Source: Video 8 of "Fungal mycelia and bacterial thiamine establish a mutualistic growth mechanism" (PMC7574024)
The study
The authors grow the filamentous fungus Aspergillus nidulans together with the bacterium Bacillus subtilis, and use live imaging, genetics, transcriptomics and mass spectrometry to test how the two affect each other in space and in metabolism.

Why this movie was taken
It is the flagella-mutant co-culture in a set of three time-lapse movies; the other two show wild-type B. subtilis with the fungus and wild-type B. subtilis alone. The bacteria here are a Δhag deletion strain, which lacks flagella, and appear green (ZsGreen fluorescent protein). The fungus is unlabelled and seen by DIC (grey); it grows as thread-like hyphae that extend at their tips and branch. Single panel, green overlaid on DIC. One frame every 10 min, about 14 h 41 min by the printed clock (caption: total 14 h). Scale bar 100 µm.

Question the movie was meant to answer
Where are the bacteria lacking flagella, relative to the fungus, as the co-culture grows, and how does their distribution change over time?

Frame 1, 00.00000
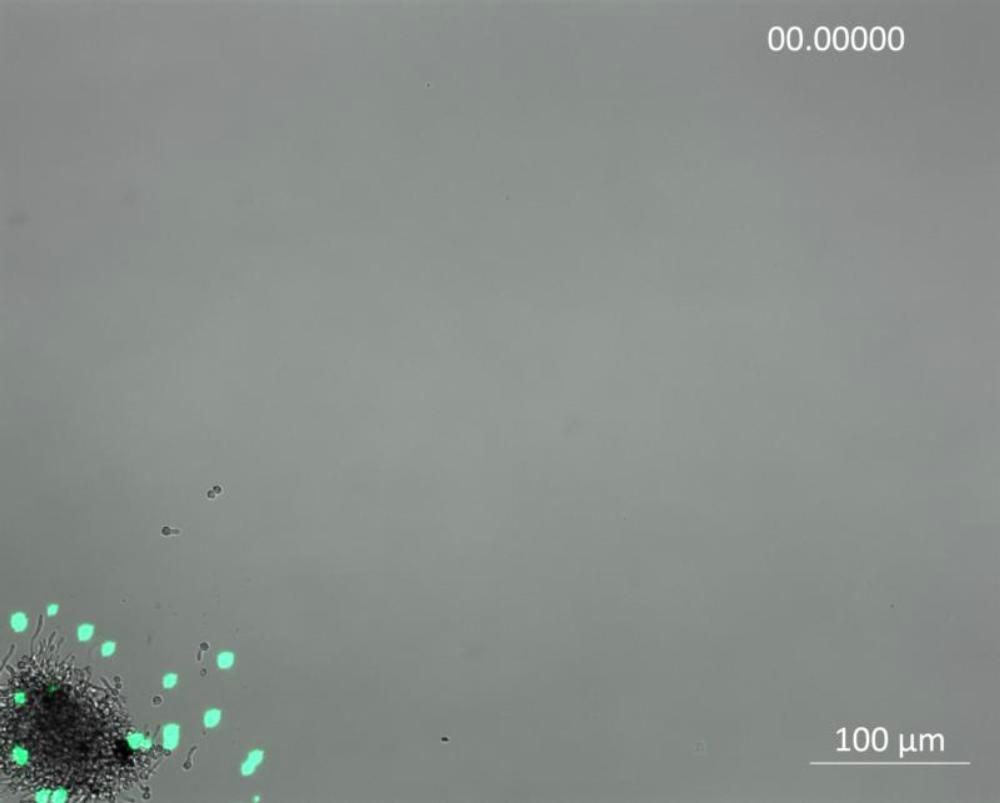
Two organisms share a surface here but spread in different ways. *Aspergillus nidulans* starts from conidia, which swell and push out germ tubes; these become hyphae that extend only at their tips and branch behind them, carrying the colony into new territory. *Bacillus subtilis* grows by rod division and normally swims with flagella built from the flagellin Hag. In other bacterial-fungal pairs, motile bacteria travel in the liquid film along hyphae. Deleting *hag* removes swimming but not growth, so the experiment asks how far the bacteria can get by division, pushing, sliding or being carried by the fungus.

The fungus is in early outgrowth: a dense inoculum of conidia and germlings bristles with short germ tubes, the longest roughly 20 µm, while a few stray conidia nearby are ungerminated or have a single short tube. The bacteria already form compact ZsGreen-bright patches, many about 10 µm across. These are too large for single rods, so they are probably microcolonies whose daughters have stayed together, although deposited clumps are possible. Some lie on or against the fungal mass, but most sit separately just beyond it, where few hyphae reach. The ground further out is uncolonised by either partner, so later spread can be judged against it.

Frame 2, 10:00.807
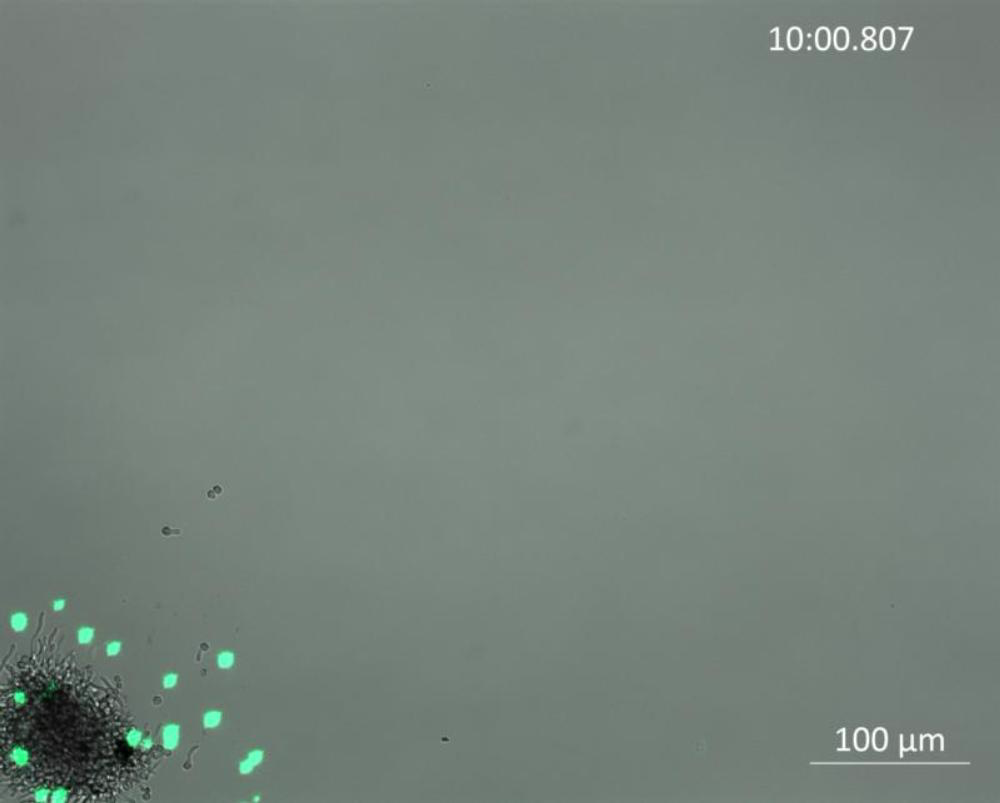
Ten minutes is less than one typical *B. subtilis* doubling, and both partners have barely changed. The ZsGreen patches keep nearly the same number and size, and no bacteria appear on the open ground beyond them. The germ tubes fringing the fungal mass lengthen by a few micrometres at most, and the stray conidia stay put.

The one difference is that a few bacterial patches near the fungal edge shift as whole clumps: the smallest moves about 5 µm and a neighbour about 3 µm, while those farther out stay almost fixed. Because the conidia and germlings beside them do not move, this is not field drift. Without flagella the cells cannot be swimming, so the clumps are probably loosely attached and nudged by local flow in the liquid film or by growing germ tubes; no contact is clear enough to decide. Staying in clumps fits the idea that daughters remain together, but does not prove it.

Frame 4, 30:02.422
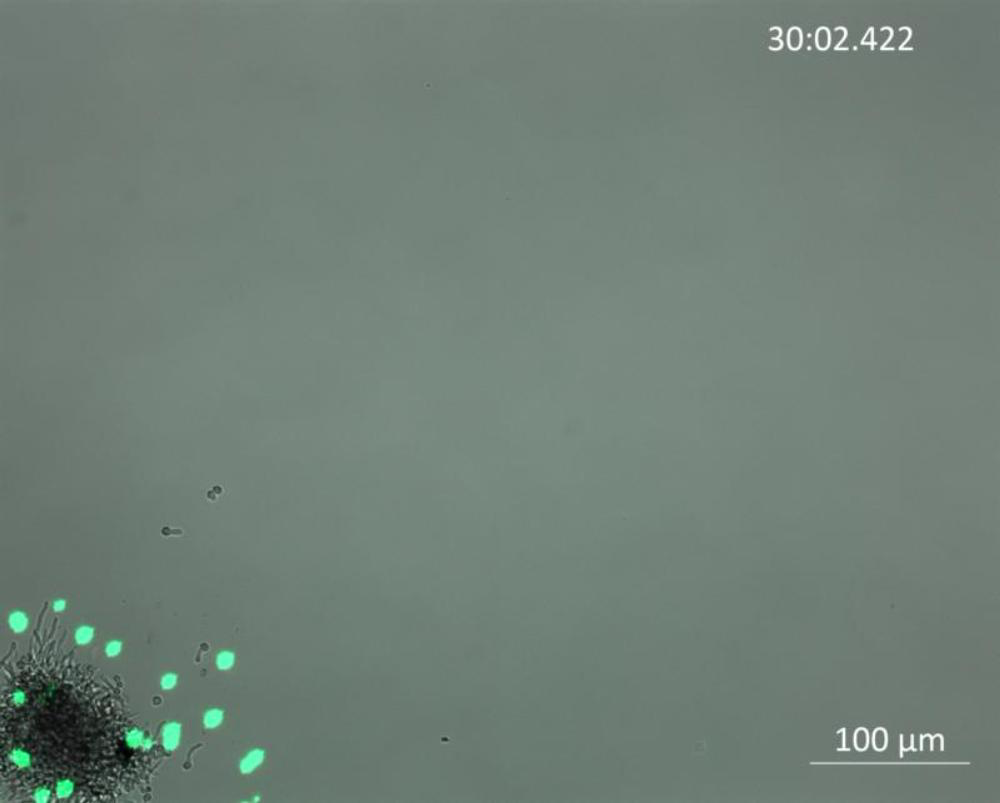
The fungus is gaining ground by tip growth while the flagella-less bacteria mostly stay where they were. The longest germ tube at the fungal edge advances about 7 µm in 20 minutes, and its tip now lies level with the smallest bacterial patch, a few micrometres to its side. A separate germling beside the mass also lengthens, whereas the most distant conidia barely change. Polarized secretion at the tip probably drives this extension, as in other filamentous fungi.

The bacterial patches become slightly rounder or fuller, and one two-lobed patch beyond the fungus closes into a single oval. Division, with daughters filling the gap, would explain this, though two clumps settling together would look similar, and bright ZsGreen signal hides individual rods. The smallest patch shifts toward the fungus and then back, so its earlier displacement looks more like wobbling on a loose attachment than directed travel. Another patch, on the fungal mass, moves about 6 µm away from its neighbour, perhaps pushed by growing germ tubes. No bacteria have spread along the extending tubes.

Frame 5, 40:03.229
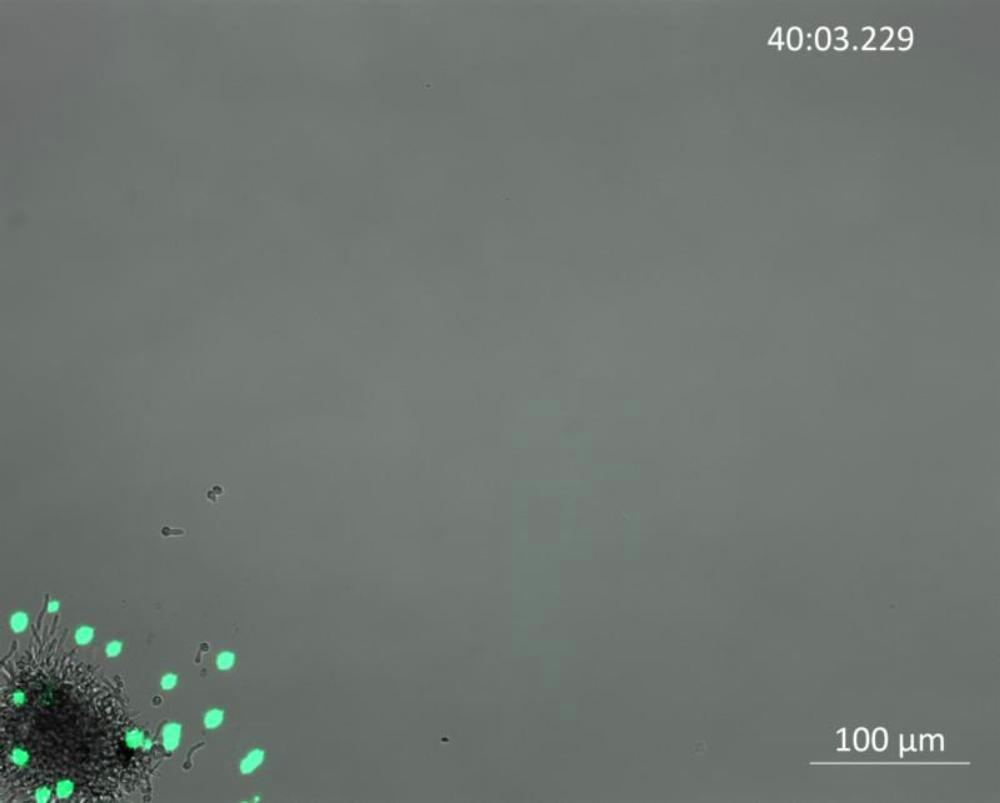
The fungus is now growing past the bacteria. The longest germ tube lengthens by about 4–5 µm in 10 minutes, similar to or slightly faster than before, and its tip now extends beyond the smallest ZsGreen-marked clump. The isolated germlings barely lengthen.

That clump shifts about 3 µm sideways toward the tube and now sits almost against it, while the neighbouring patches stay put. It has moved as a unit, so this still looks like passive displacement of a loosely held microcolony. Capillary pull in the liquid film around the tube could draw it in, and so could adhesion after a chance contact. Its earlier back-and-forth movement means this approach may not last.

The other patches show no clear growth, so most of this interval's change is fungal. No bacteria appear along the newly extended tube or on the open ground, where the faint blocky haze is a compression effect.

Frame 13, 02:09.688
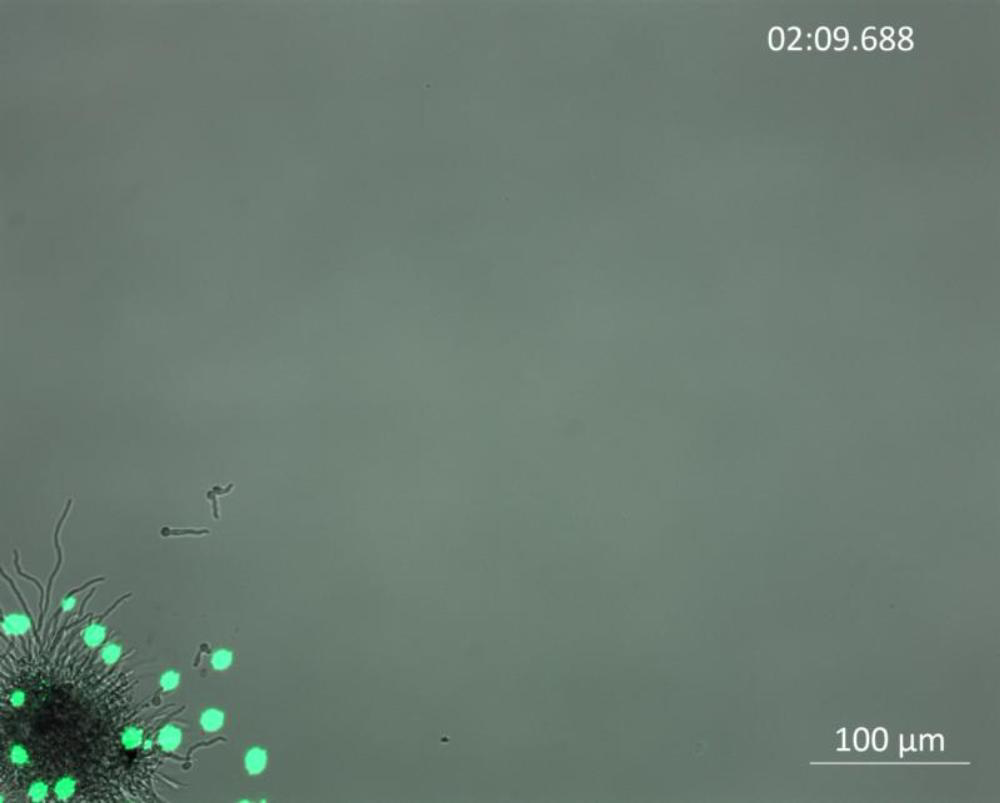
The fungus has moved into fast, polarized hyphal growth (the clock has dropped its zero-minutes field, so this is about 2 h, 80 min later). The leading hypha gains about 60 µm, accelerating from roughly 5 to 9 µm per 10 min, probably because a longer hypha can feed more secretory vesicles to its tip. Other hyphae fan outward, and the distant germlings also elongate, one cluster with two tubes, so their earlier slowness was delay rather than death.

The bacteria without flagella grow but do not follow. Isolated patches that receive no visible arrivals enlarge their footprint by roughly a quarter to a half over these 80 min, which fits division within cohesive microcolonies; flattening, or brighter cells in an already saturated signal, could add to it. No ZsGreen-bright cells line the new hyphae or reach open ground; the even haze is background. The smallest clump leaves the leading hypha, shifting about 10 µm sideways among newer ones, so its contact did not hold. A larger patch shifts about 6 µm toward its neighbour as hyphae pass, consistent with pushing. Patches farther out barely move, while the front overtakes those near the fungal edge.

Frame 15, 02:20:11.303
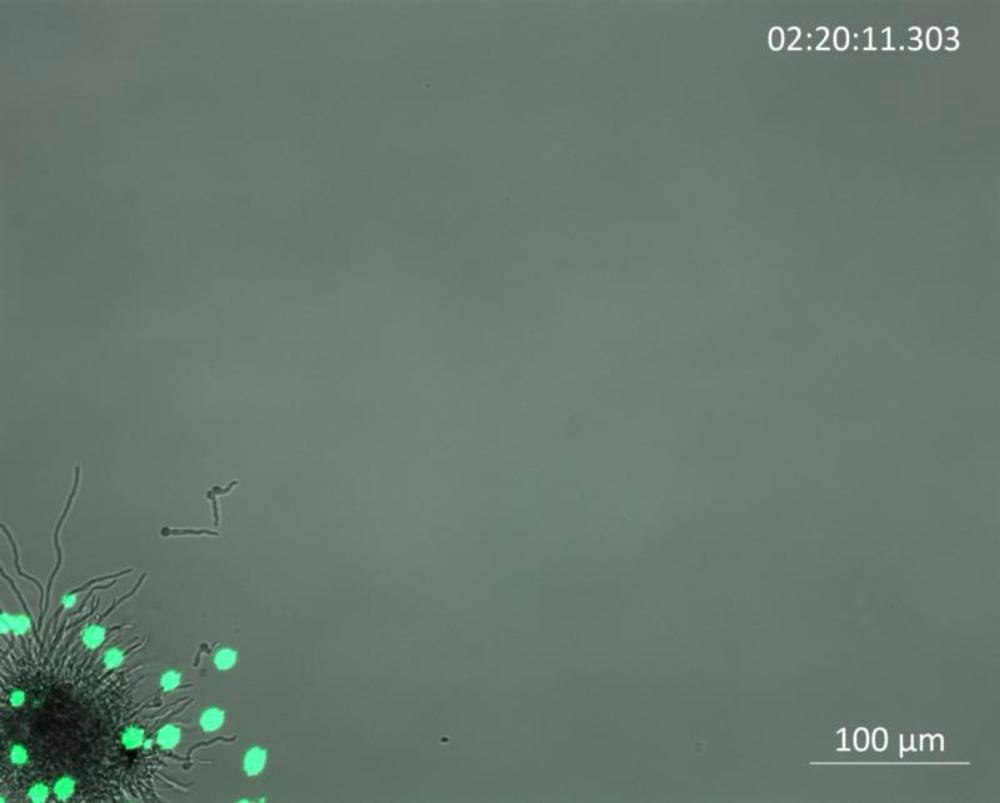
The longest hyphae are now in sustained fast extension. The leader adds about 20 µm in 20 minutes, roughly 10 µm per 10 minutes and slightly faster than before, and several neighbours gain 15–20 µm. The isolated germlings still lag at about 6–7 µm, probably because their short tubes have less cytoplasm to supply vesicles to the tip. Two of these tubes nearly meet, but no fusion is visible.

The bacteria without flagella still move only as clumps. A broad patch among the hyphae opens into two lobes, one of them now cut off by the edge of the field, so its total size cannot be judged; growing hyphae parting two joined microcolonies is one explanation, and a second clump pressing in from outside the field is another. A patch at the fungal edge first slips about 5 µm away from its neighbour, slightly toward the fungal mass, then comes part of the way back, ending about 3 µm from where it began. Another moves about 2 µm away from a germling whose new short tube points toward it. Hyphal pushing fits the second of these better than the first, and local flow remains possible for both. The smallest clump barely moves, and no ZsGreen-bright cells follow the advancing tips.

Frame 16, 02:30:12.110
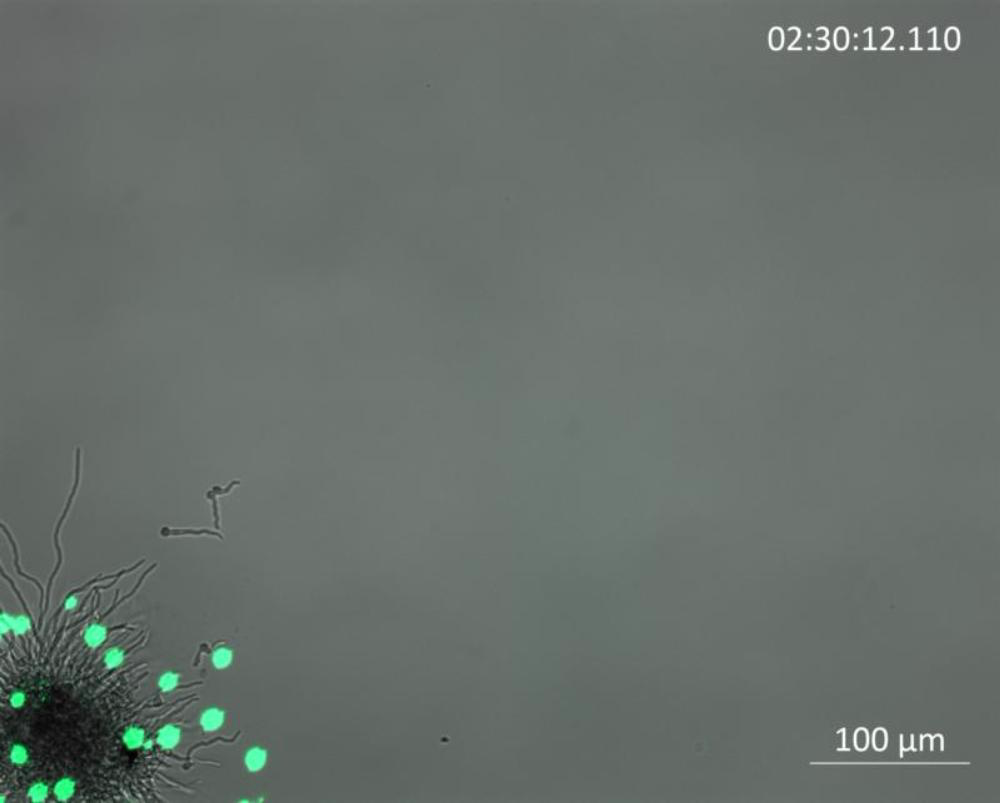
The hyphae keep extending fast. The leader adds about 11 µm in 10 minutes and two neighbours about 9–10 µm each, so the leader's rate is near its previous value. The isolated germlings still lag at roughly 1–4 µm. Where two of their tubes nearly meet, the longer one curves past and away from the other's tip, with no visible fusion. The bend could be avoidance or ordinary wandering of the tip's growth direction; one encounter cannot tell.

The bacteria without flagella remain in place as compact, ZsGreen-bright microcolonies with no clear growth. The clump beside the small germling moves back about 2 µm toward it, although the germling's tube is still there. That reversal weakens pushing as the explanation for its earlier shift and fits better with a loosely held clump wobbling. The patch at the fungal edge that had slipped away from its neighbour holds its new place, and another edge clump drifts only about 1 µm inward while a hypha beside it lengthens. No bacteria line the new hyphae, and the blocky haze on open ground is a compression effect.

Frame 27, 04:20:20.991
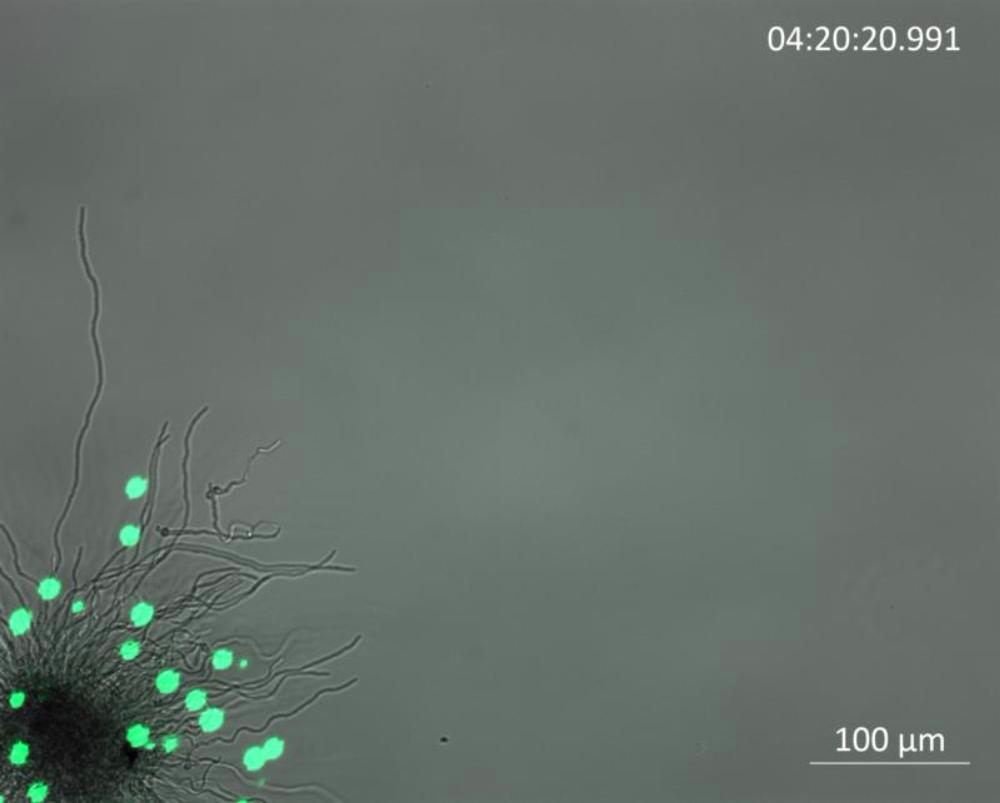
The flagella-less bacteria now disperse, but only as clumps and well behind the fungal front. The broad patch at the hyphal bases sheds a ZsGreen-bright clump about 13 µm across, which by 03:00 lies some 35 µm farther out against the leading hypha. It moves almost 40 µm farther along that hypha by 03:20, crosses about 40 µm sideways to neighbouring hyphae, steps outward about 20 µm more, then stops. A second clump leaves the same patch at about 04:00 and reaches the neighbouring hyphae in two leaps of roughly 50 and 30 µm, stopping just inside the first. At 10 min sampling, identities are likely rather than certain.

On another flank, a patch beside the fungal mass opens into two lobes and then loses most of its bulk, while clumps appear on or beside its neighbours. The clump that comes to rest against the outermost microcolony by 04:10 is not one of these pieces: it can be followed in from the edge of the field from about 03:20. Film flow or capillary pull probably carries the clumps, and shifting hyphae may help; sliding is less likely for intact clumps moving in uneven leaps.

The leading hypha adds about 150 µm, accelerating from roughly 11 to 15 µm per 10 min, and its tip lies about 170 µm beyond the farthest clump along that side. My earlier picture of clumps merely wobbling in place was therefore too limited.

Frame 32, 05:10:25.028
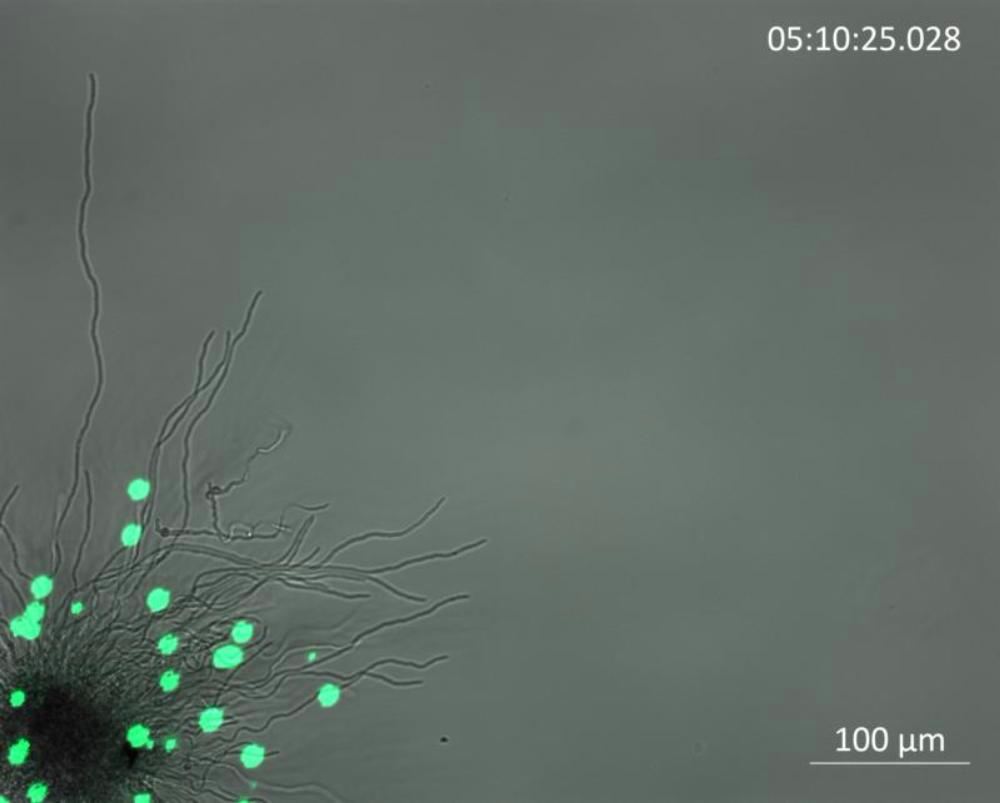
The fungus keeps widening its lead, while the flagella-less bacteria advance in bursts as whole clumps among its hyphae. The leading hypha adds about 84 µm, near 17 µm per 10 min, and others now nearly match it, so the front is becoming a broad fan.

One ZsGreen-bright clump leaves its partner and shifts almost 50 µm outward along an established hypha, by roughly 20, 17, 12 and 5 µm per frame before stopping. A small fragment travels about 43 µm, then also halts. Their slowing and stopping while tips grow on argues against carriage by a tip, and the hyphal wall behind a tip does not slide forward. Film flow or capillary forces, ending in re-adhesion, are more likely; pushing by neighbouring hyphae remains possible.

Other clumps touch, fuse in outline and part again, so patch size is a poor measure of division. The two clumps beside the inner stretch of the leader barely move, leaving its tip about 260 µm ahead.

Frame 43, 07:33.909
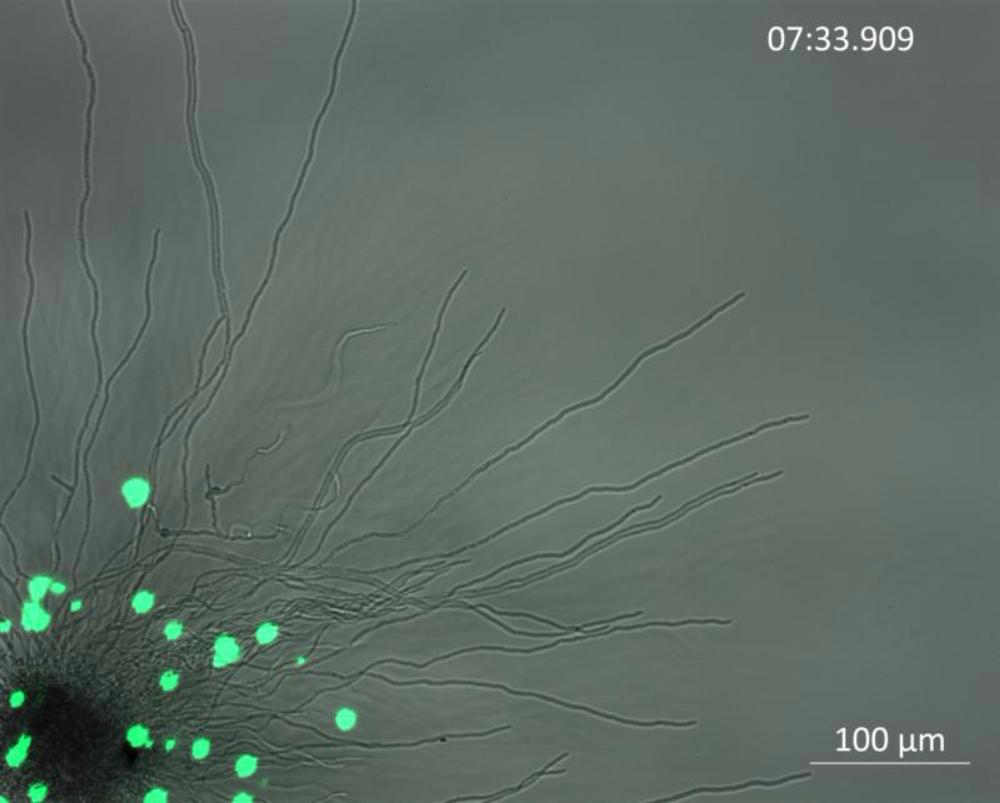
The fungal front is running away from the flagella-less bacteria, whose clumps now move back and forth rather than steadily outward. Several hyphae extend at about 20 µm per 10 min, and the first leader has left the field. The leader also starts a lateral branch far behind its tip by about 06:00, which reaches only 10–15 µm, probably because a new tip initially receives fewer vesicles.

The inner of two outlying ZsGreen-bright clumps apparently joins its partner by 05:30, leaving one larger patch that stays put, so its enlargement is mostly coalescence. Between 06:00 and 06:20 two other clumps jump outward about 28 and 36 µm, then retreat roughly 20–25 µm by 06:40. One of them keeps falling back, and by 07:00 it lies about 50 µm inward of its farthest point, behind where it started; the other stays partway out. Some neighbours shift by up to 10 µm and others hold. Shared timing and reversal favour a pulse of film flow acting on weakly attached clumps, though shifting hyphae could contribute. My earlier "advance in bursts" implied too much direction. The gap between the outermost clump and the nearby front grows from roughly 75 to over 200 µm.

